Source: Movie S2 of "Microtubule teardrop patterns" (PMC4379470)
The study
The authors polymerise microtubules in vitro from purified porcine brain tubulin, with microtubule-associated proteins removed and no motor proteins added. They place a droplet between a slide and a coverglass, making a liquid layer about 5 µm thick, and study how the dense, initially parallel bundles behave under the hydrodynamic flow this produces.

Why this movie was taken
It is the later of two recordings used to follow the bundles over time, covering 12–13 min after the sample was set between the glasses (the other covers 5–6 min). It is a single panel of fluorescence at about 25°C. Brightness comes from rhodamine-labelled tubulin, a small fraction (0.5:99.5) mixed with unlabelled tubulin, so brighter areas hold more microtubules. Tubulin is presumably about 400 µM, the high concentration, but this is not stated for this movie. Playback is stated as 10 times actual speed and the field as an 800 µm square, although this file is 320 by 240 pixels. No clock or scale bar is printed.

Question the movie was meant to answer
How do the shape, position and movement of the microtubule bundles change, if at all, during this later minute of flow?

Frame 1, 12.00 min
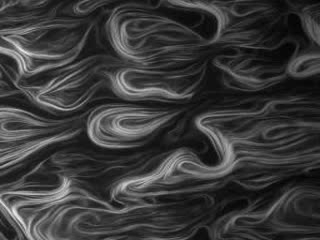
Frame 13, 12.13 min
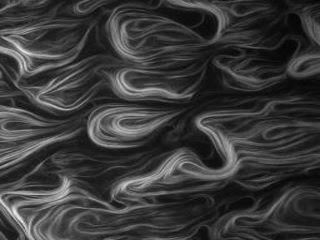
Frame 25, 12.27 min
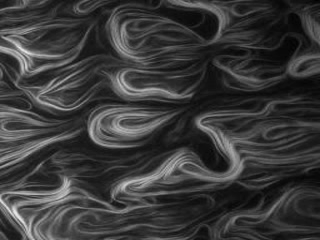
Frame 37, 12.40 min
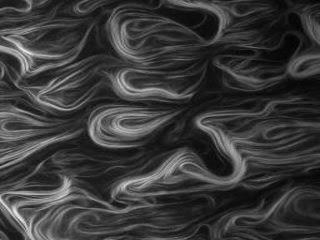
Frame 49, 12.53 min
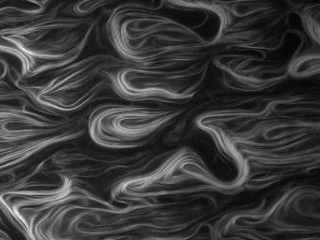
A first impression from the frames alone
Strands ahead of the bend appear to be folded back and laminated onto its outer wall, so the bend may grow by accretion. Seen: at 12.00 min a strand leaves the outer curve and runs away along the common axis. By about 12.26-12.53 min its base has turned to lie along the wall as a separate outer layer with a free-looking upward tip, and by about 12.73 min it can hardly be told from the wall. Short oblique barbs persist along the outer face of the upper limb where other axial strands meet it. Inference: the advancing wall bulldozes filaments from ahead, turns them through a large angle and packs them on. The bend could then gain contour without one bundle being drawn out. This offers an alternative to the sliding or slack proposed in the notes, and qualifies the reading that the strands ahead simply stay put: their far ends do, their near ends may be consumed.

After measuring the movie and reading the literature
Moving microtubule fold gathers a strand but thins
As flow pushes one bend of microtubule bundles forward, a strand ahead of it is turned and pressed onto its outer face, yet this bend doubles in length mostly while its own bundle thins, so gathering strands is not what mainly lengthens it.

Two tests limit this result. Thinning was looked for in a second bend, in Movie S1, and not found: that bend doubles in length but its band of fluorescence grows by 68 percent and its sections fall only 7-17 percent. And tracing of marked material, which would settle where new length comes from, cannot be done on these movies. The claims below concern one bend.

The first reader's observation stands. In frame 1 of the main movie a strand peels off the outer curve and turns over a shoulder into the common axis. The wall advances while the shoulder hardly moves. The strand's base turns from about 50 to 89 degrees by frame 31 and to about 134 degrees by the end. Its gap to the wall shrinks from about 8 to 5 pixels or less and is lost at two of three rows by frames 49-55; at the third, two peaks 3 pixels apart remain. A free-looking tip is visible by about frames 34-46. Far parts of the strands stay still. Drift, bleaching and saturation are too small to matter. But of three groups of strands followed ahead of this bend, only this one merges; the lower pair instead dents the wall.

The inference that the bend gains contour by accretion, without being drawn out, is not supported for this bend. Contour goes from 75 to 157 pixels. The best estimate of wall fluorescence rises 13 percent, under a third of what lay in the swept zone, although other masks range from a 27 percent fall to a 43 percent rise. The lower limb narrows from 12.2 to 3.8 pixels and loses 81 percent of its fluorescence per length, against 6-13 percent in a pinned teardrop wall. Drawing out is thus the likelier main source, with gathering a supplement. Sliding, feed and breakage are not told apart.

The key strand may even have been a splayed part of the wall all along, since it is continuous with it in frame 1 and hardly brightens as it turns. Depth is not resolved.

In Movie S1 strands converge ahead of an advancing wall, but without a clean fold-and-merge. Movie S3 showed none in the crop viewed.

The paper describes bundles accumulating on fixed teardrops and breaking in gaps; its figures from this movie, 2B, 2E and S5, leave the bend out. Literature searches found no passive equivalent. This is a modest new case of accumulation already reported.

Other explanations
(a) Accretion is the main source of new contour, so no bundle need be drawn out. Against, in the main movie: lower limb -81%, wall fluorescence +13% by the best estimate. For: the fixed window gives +43%, and the Movie S1 bend gains fluorescence without clear thinning. 12% for the main-movie bend; open for Movie S1, where feed of bundle from the left would look the same.
(b) The strand was always a splayed part of the wall; the wall closed along it and its continuation was shed at the shoulder, no new material. For: continuous with the lower wall in f1, wall-side layer about 130 grey levels against about 86 for the axial part, and its brightness hardly rises as it turns. Against: little. 45%, compatible with drawing out.
(c) Only overlap in depth within the 5 µm layer. Against: the layer turns with the wall, and no axial strands reappear behind it. No depth data. 15%.
(d) Drift, bleaching, saturation or splicing: excluded by a check.

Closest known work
Nearest, opened: PMC4379470 (the source). Same: accumulation of bundles on curved bundles and breaking at high curvature. Left as new: the wall moves and the strand waits, joining is on the downstream face, and this bend thins while lengthening. PMC9730755 (opened in passages): motor-driven bundles that bend, buckle and merge through sliding; not passive, no moving fold. PMC13308056 (opened in passages): capillary bundling by condensates; no flow-driven gathering. PMC6533735 (abstract only): microtubules meeting obliquely rotate into alignment in fission yeast spindles, with motors. PMC9044060 (abstract only): carbon nanotube bundles buckling in shear flow. The search covered openly licensed titles and abstracts only.

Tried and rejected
Fixed 12 px window total, +43%: set aside because the path hugs the inner edge early and the window misses wall. Threshold masks, -12 to -27%: depend on threshold. Fixed polygon, -26%: the wall leaves it late; a larger box stays within 1% to f61, then falls 5%. Bottleneck brightness: uninformative. Optical flow in the dark lumen: too little texture. Movie S1 bend measured as a repeat of thinning: it came out against it, though the path runs along the inner layer and the band includes converging neighbours.

